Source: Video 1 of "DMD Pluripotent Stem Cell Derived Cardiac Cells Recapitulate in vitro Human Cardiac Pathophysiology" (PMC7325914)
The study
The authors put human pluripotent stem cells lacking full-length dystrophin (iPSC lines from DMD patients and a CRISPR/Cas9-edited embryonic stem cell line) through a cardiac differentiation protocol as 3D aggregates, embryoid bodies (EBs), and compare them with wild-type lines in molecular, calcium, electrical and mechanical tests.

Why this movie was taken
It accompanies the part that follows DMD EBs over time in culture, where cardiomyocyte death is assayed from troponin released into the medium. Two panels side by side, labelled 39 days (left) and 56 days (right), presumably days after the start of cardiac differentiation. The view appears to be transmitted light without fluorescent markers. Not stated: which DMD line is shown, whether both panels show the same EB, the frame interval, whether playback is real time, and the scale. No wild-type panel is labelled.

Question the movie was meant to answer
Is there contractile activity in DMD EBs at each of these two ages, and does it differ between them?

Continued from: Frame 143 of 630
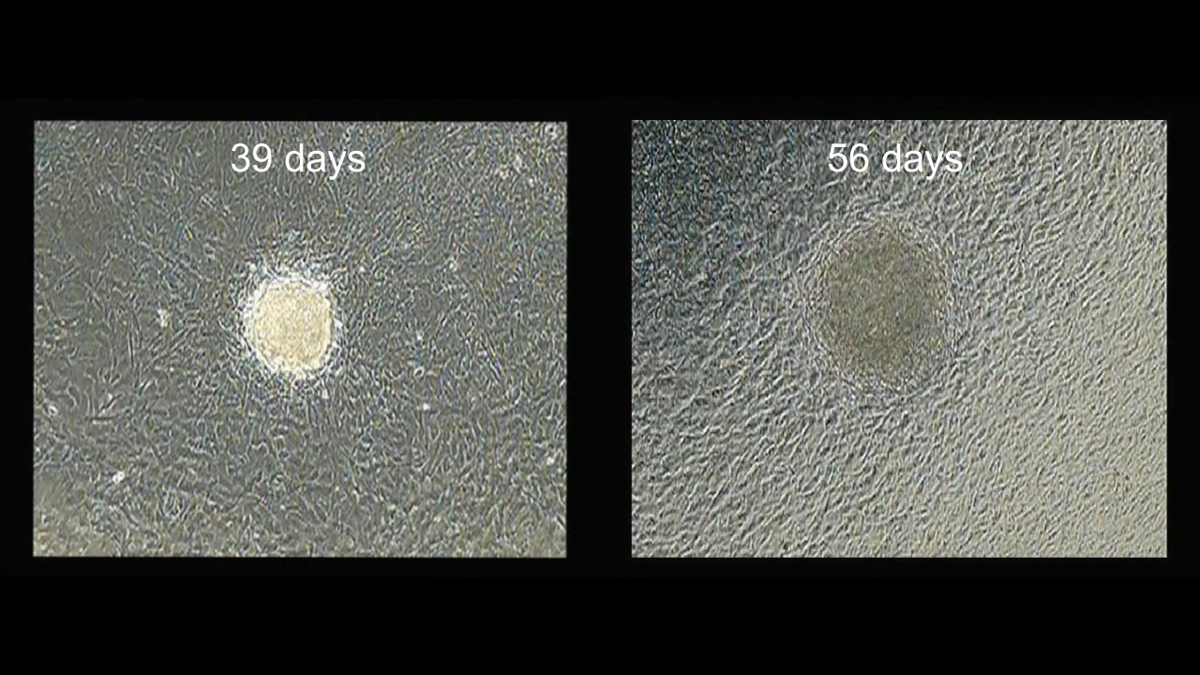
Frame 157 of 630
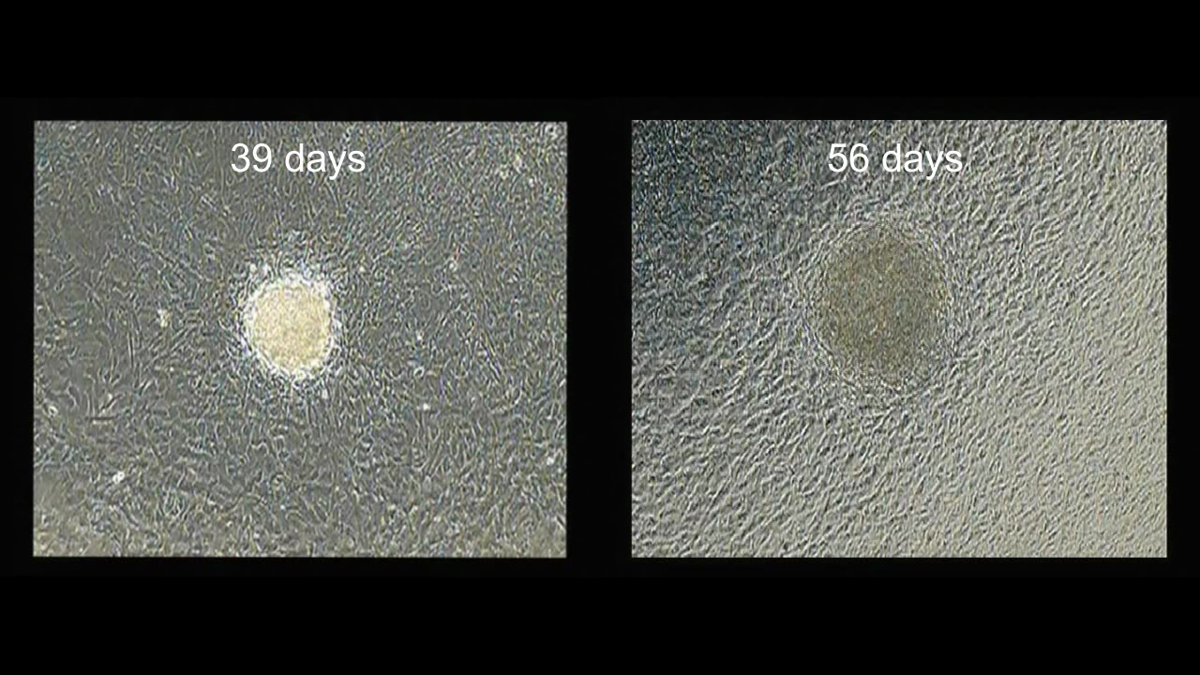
Both EBs contract within this interval. The 56-day EB reaches its tightest shape first, about ten frames after it began to shorten, with its margin pulled in by roughly five percent of its radius and its core at its darkest. The surrounding sheet is drawn inward on every side, by less and less with distance but still about one EB radius beyond the rim, so the attached cells carry part of the load. It then starts to spread again and has lost about 40 percent of its shortening by the end, as calcium leaves the cytosol and cross-bridges detach.

The 39-day EB starts its own beat while the older one is at its peak. In about six frames its centre darkens and its edges move inward, most along one flank. The shortening averages only about one percent of its radius, and movement fades within the crowded margin, leaving the spindle-like cells and rounded pair farther out unmoved. Fewer contracting cells, more resistant tissue or a stiffer attachment could each explain the weaker pull. The two recordings are separate, so the near-coincidence has no biological meaning. Contractility is now visible at both ages.

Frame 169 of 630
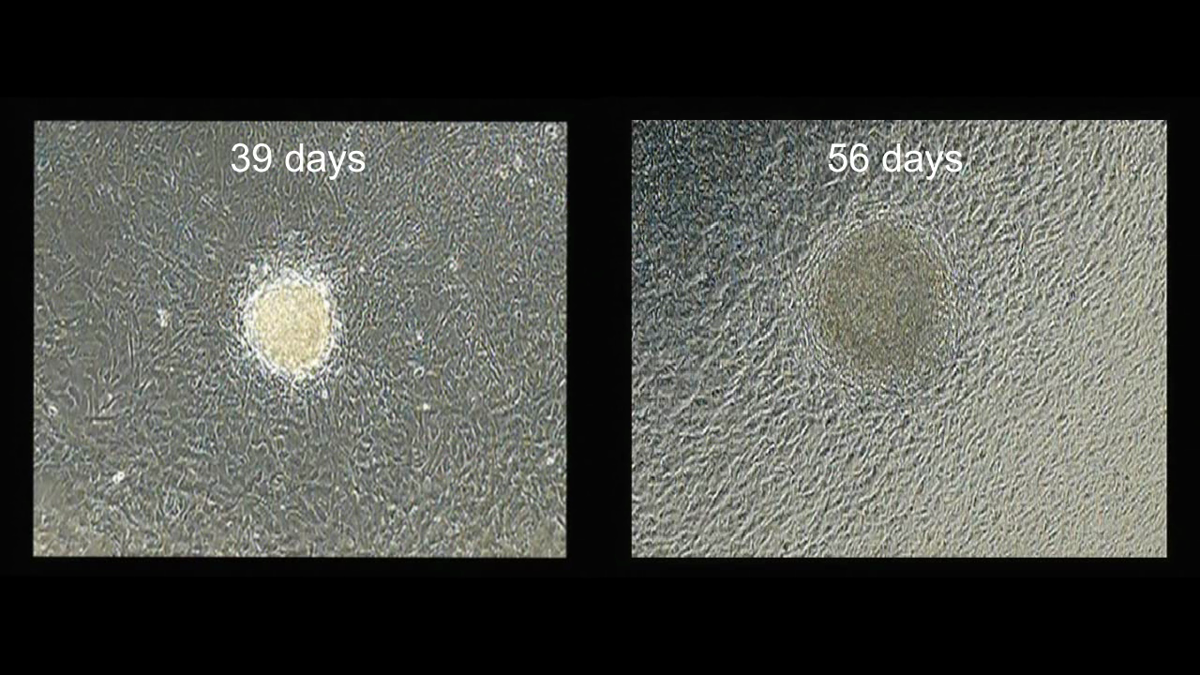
The 56-day EB completes most of its relaxation, while the 39-day EB stays contracted. At 56 days, the core brightens, the margin spreads back outward and the cells banded around the flanks separate again, as the stretched sheet recoils with it. By the end only about a tenth of the shortening is left. If playback is real time, the whole twitch took about one second, a plausible length for immature cardiomyocytes clearing calcium slowly.

At 39 days, the mound holds its narrowed, darker shape almost unchanged for about ten frames and only begins to let go at the end, first along the flank that moved most. Such a plateau means cross-bridges stay calcium-activated for several tenths of a second, probably because a long action potential keeps calcium entering. Action potentials were prolonged in cardiomyocytes from two other DMD patients [PMC6378185], but without a wild-type EB this movie cannot tie the plateau to dystrophin.

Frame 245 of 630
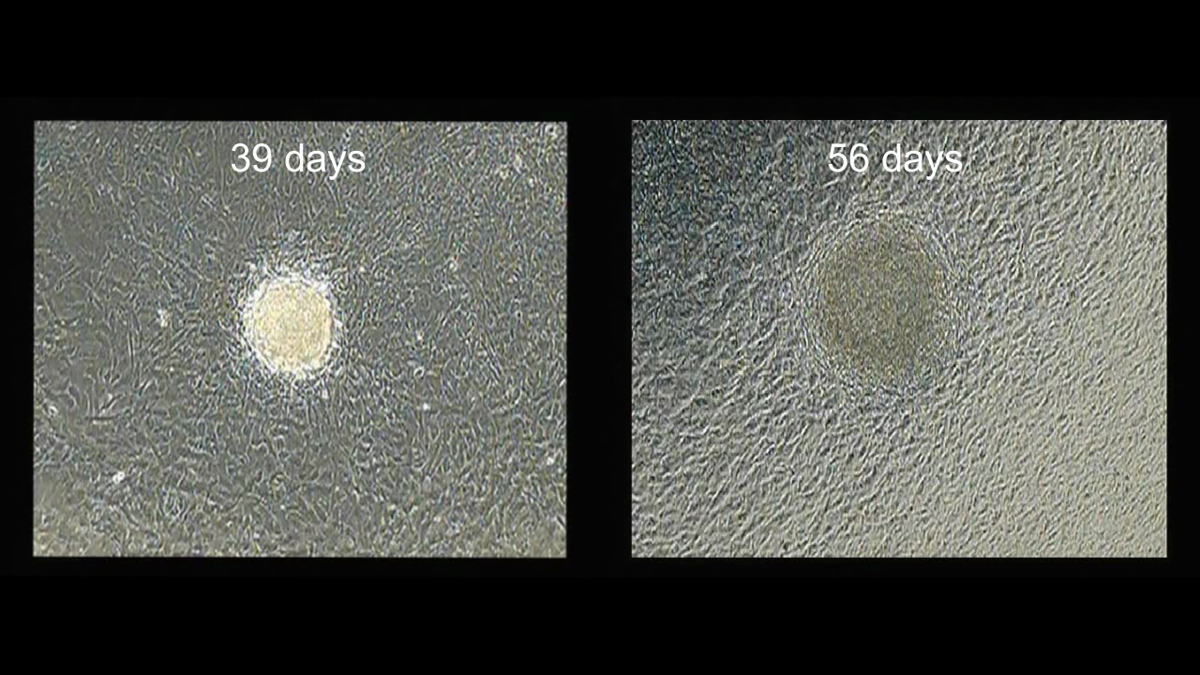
The 39-day EB relaxes at the start of this stretch, completing one full beat. Its dense centre brightens and spreads back within about eight frames, with the strongly moving flank returning last, and then creeps to its resting outline over the next ten or so. From start to near-complete relaxation the beat lasted about 25 frames, just under a second if playback is real time. The inward and outward movements follow the same pattern as the spreading at the opening of the movie, so that too was most likely the end of a beat. The rounded pair and distant spindle-like cells stay put throughout.

The 56-day EB loses the last trace of its shortening over several tens of frames, probably the slow, viscous settling of its tissue, with some of that tail due to video encoding. No second contraction follows at either age, so both EBs spend the remaining two to three seconds at rest.

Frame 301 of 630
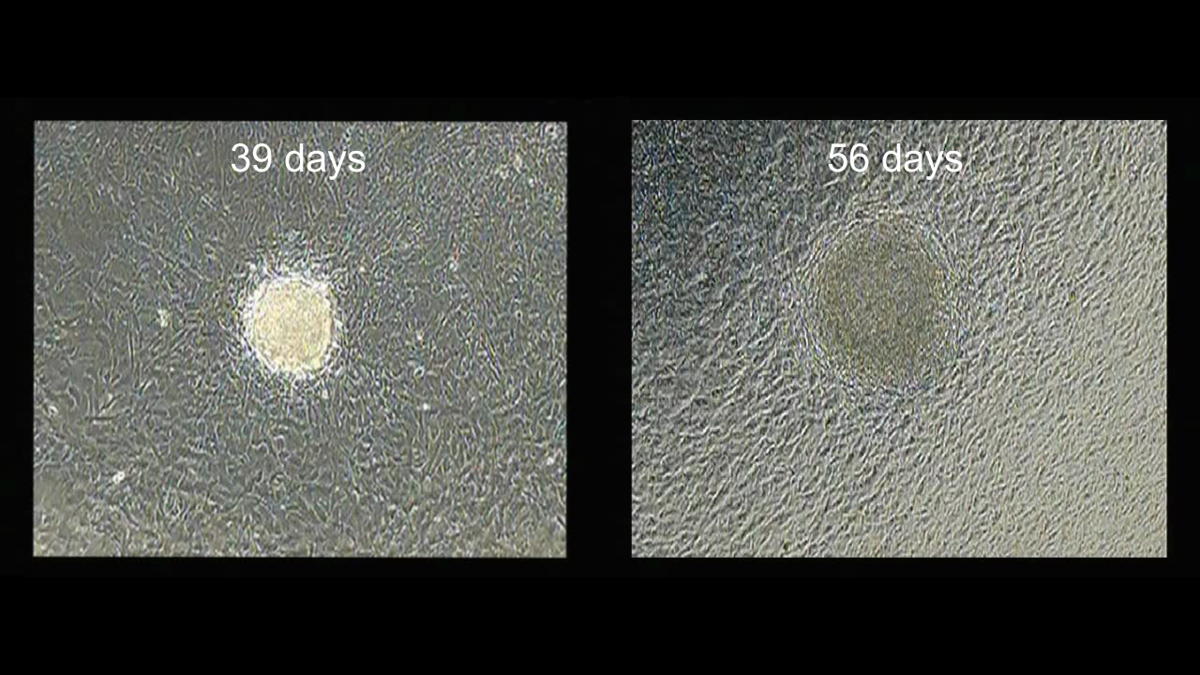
Both EBs rest throughout this stretch. At 56 days, the concentric cells hugging the rim keep their order and spacing, and the sheet beyond them stays still, so the attached tissue is neither being pulled in nor recoiling. At 39 days, the mound stays in register with the spindle-like cells and the rounded pair. Fine texture shifts everywhere in both cultures at the very end come from video encoding and displace no tissue.

Both EBs have shown that they can contract, so this is a pause between beats, not loss of contractility. During it the myofilaments are off, calcium stores refill, and pacemaker cells drift toward the next threshold. If playback is real time, each EB has now been relaxed for more than four seconds, which makes the rhythm slow at both ages. Slow pacemaker currents could explain this, or pacemaker cells too few or too weakly coupled to drive the rest.

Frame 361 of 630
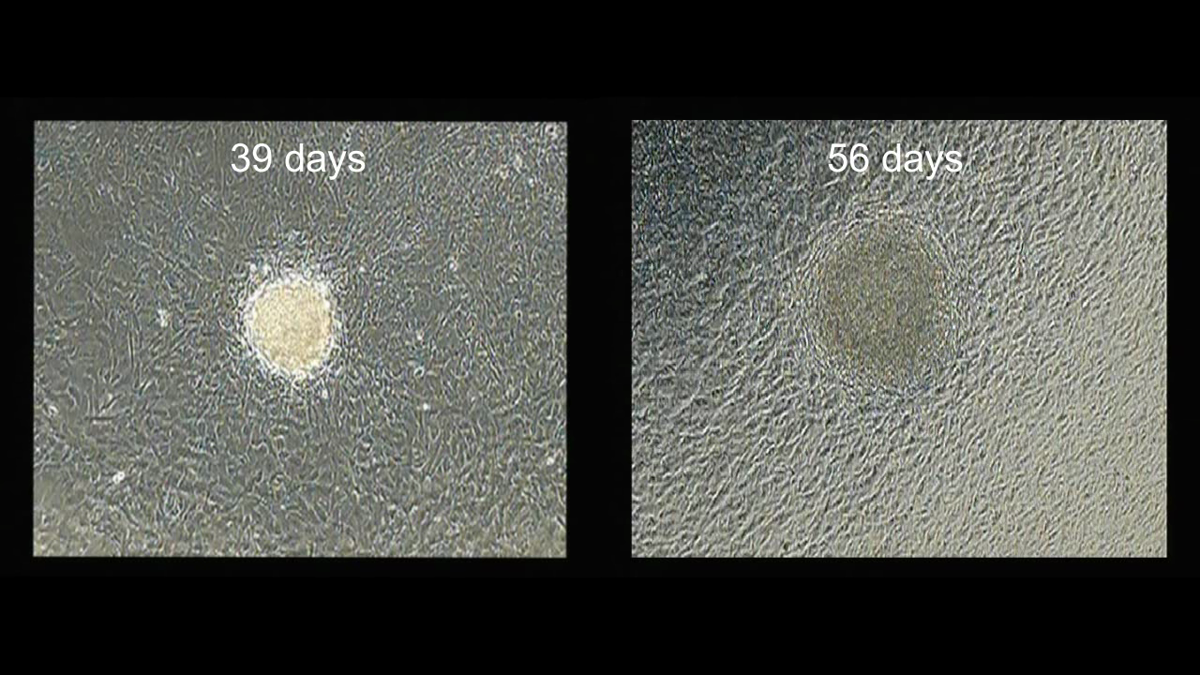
The 39-day EB contracts again at the end of this stretch. It rests for more than 50 frames, then within about five frames its centre darkens and narrows, with the same flank moving inward most and the bright border beside it broadening. The amplitude and pattern closely match its previous beat, so the same coupled group of cardiomyocytes is firing and its excitation probably spreads in much the same way. The rounded cells and spindle-like cells farther out stay put, as the crowded margin again absorbs the strain.

This beat starts about 205 frames after the previous one, some seven to eight seconds if playback is real time at 25 to 30 frames per second. That is slower even than the 18 to 22 beats per minute reported for other DMD patient-derived cardiomyocytes [PMC6378185], though temperature, pacing cells and true frame rate could all shift it.

The 56-day EB keeps its rim and surrounding bands in place. It has not contracted again since its one twitch.

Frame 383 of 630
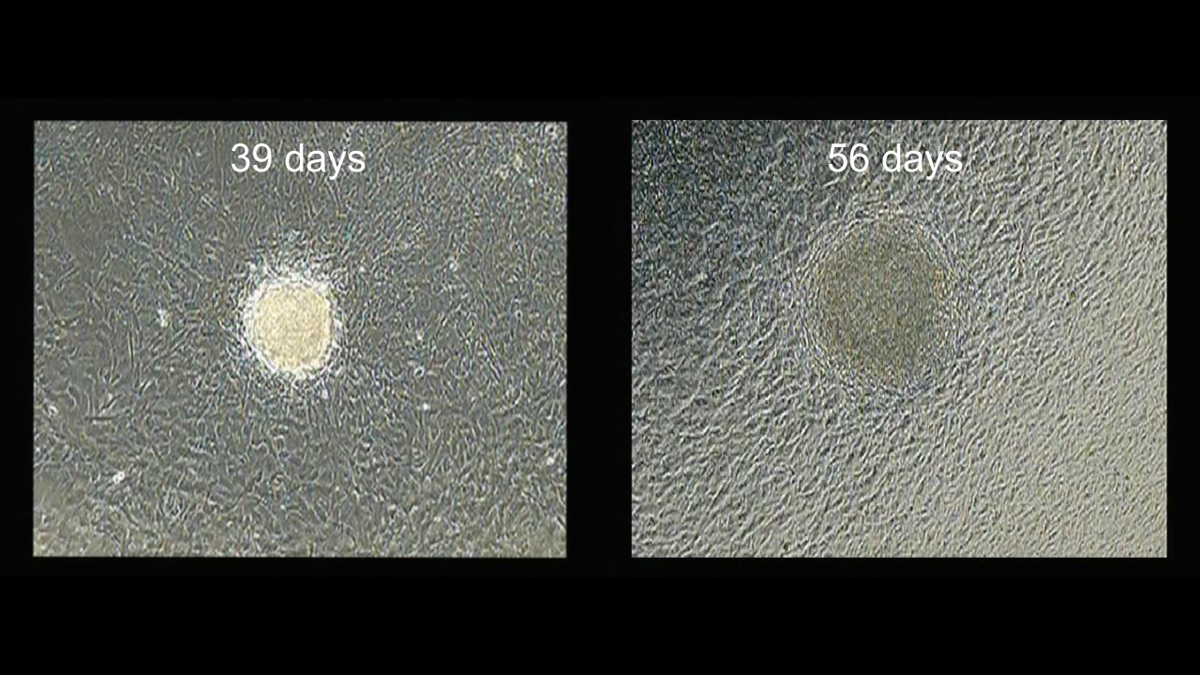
The 39-day EB finishes its beat. Its centre stays narrowed and dark for about the first twelve frames, then brightens and fills out again along the strongly moving flank within about six to eight frames, while the rounded cells and spindle-like cells beyond hold their positions. Calcium is leaving the myofilaments, cross-bridges are detaching and the compressed tissue is springing back, thinner and so more transparent.

Plateau and relaxation repeat those of the earlier beat in duration and in place. If playback is real time, the contraction lasted a little under a second from onset to near-complete relaxation, with the plateau taking about half of it. Such reproducibility argues for a stable, electrically coupled group of cardiomyocytes and against scattered cells firing out of step.

The 56-day EB shows no coordinated pull: its rim and the cells curving around it keep their spacing. It is in a long pause after a much larger contraction.

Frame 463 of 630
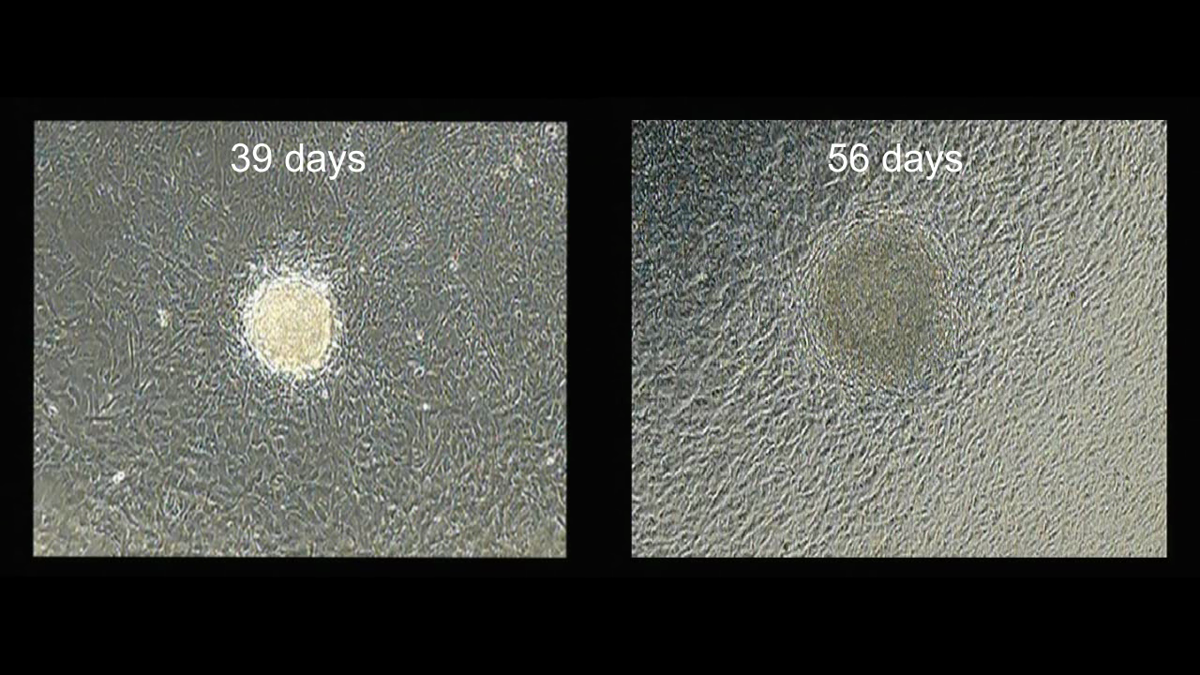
Both EBs rest over this stretch. At 39 days, the mound loses the last trace of its beat in the first few frames and then keeps its outline against the spindle-like and rounded cells, so its cardiomyocytes are not pulling on their attachments. At 56 days, the rim, the banded cells and the sheet hold still, and changes in the core are only in grain.

At an ordinary video rate this adds about three seconds of diastole. For the 39-day EB it fits the slow rhythm its beats have set. For the 56-day EB the pause is now well over twice the quiet that preceded its one twitch within this movie, if playback is steady, so it fires either very slowly or irregularly. Fewer pacemaker cells, block between them and the contracting cells, or random pauses between beats could each do this, and the frames cannot choose between them.

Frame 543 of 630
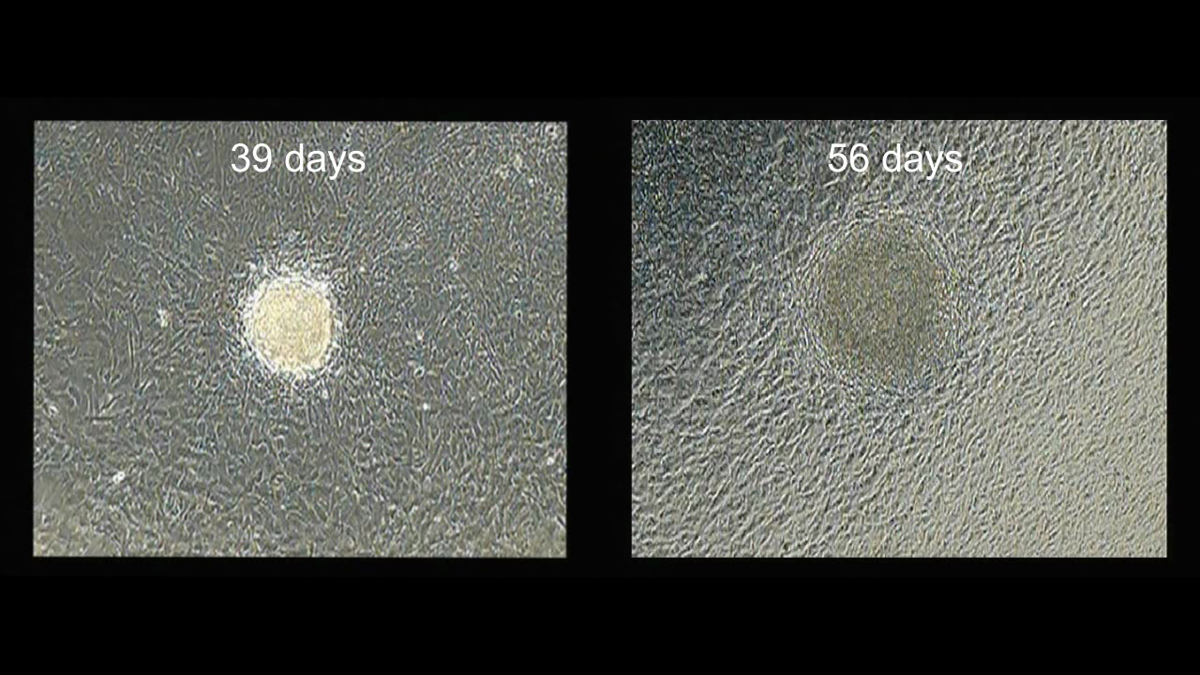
Both EBs stay at rest over this stretch. At 56 days, the cells wrapped in bands around the EB's flank and the ridged sheet they merge into keep the same spacing throughout, with neither a shared pull nor local tugging at the rim. That argues against vigorous but uncoordinated beating near this surface, because scattered cardiomyocytes firing out of step would probably jostle their neighbours even without squeezing the whole EB. Weak or deep activity could still be hidden.

At 39 days, the mound's outline stays in register with the spindle-like and rounded cells. Its pause is now almost as long as the one between its earlier two beats, so if its pacemaker is regular another contraction is due.

At 56 days, at an ordinary video rate, some 13 to 15 seconds have passed since the single contraction ended. Its cardiomyocytes can clearly still contract together, so the stillness reflects how rarely the EB is excited, not an inability to shorten.

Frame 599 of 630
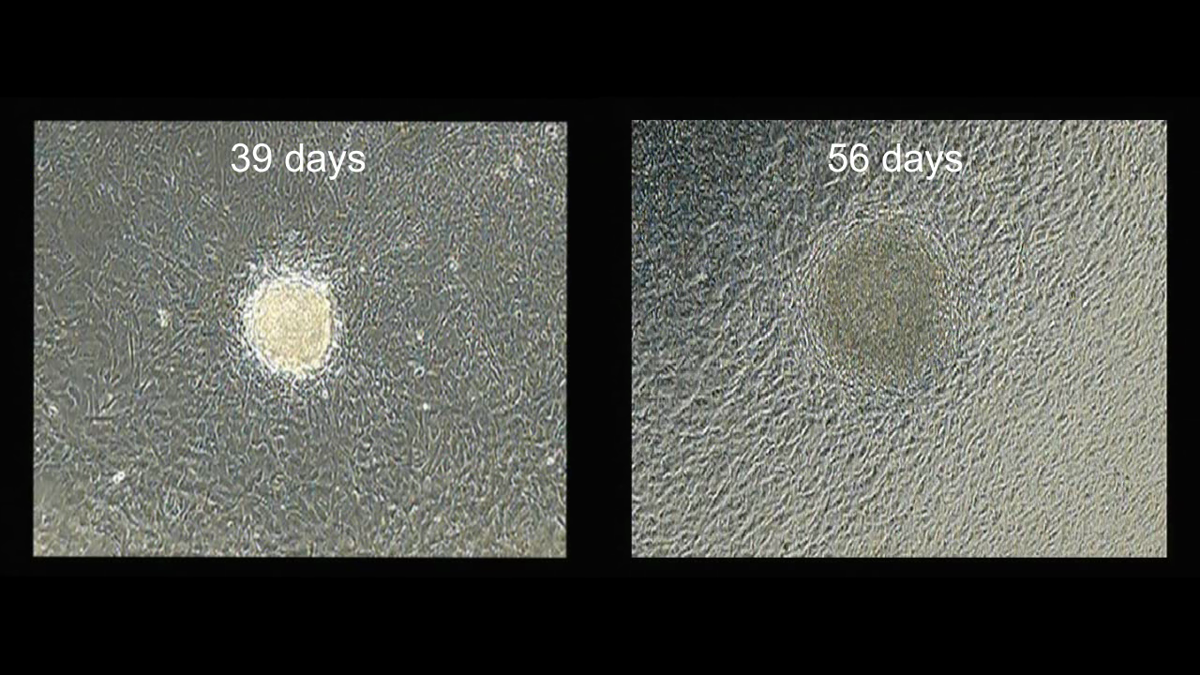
The 39-day EB contracts and relaxes once more. About ten frames into this stretch its centre darkens and narrows within some six frames, stays so for about ten, then brightens and spreads back, and it is almost at rest again some 23 frames after it began, just under a second if playback is real time. The same flank moves most, and the crowded margin again absorbs the movement before it reaches the rounded cells farther out.

This beat begins about 195 frames after the last, close to the previous gap of about 205, and equals the earlier ones in size. The 39-day EB therefore has a slow, nearly regular rhythm, about seven to nine beats per minute at 25 to 30 frames per second, with no sign of weakening from beat to beat. A pacemaker with slow diastolic depolarisation, driving the same coupled cells each time, would produce this.

The 56-day EB does not contract: its rim and bands of cells keep their spacing, and changes in its core are only in texture.

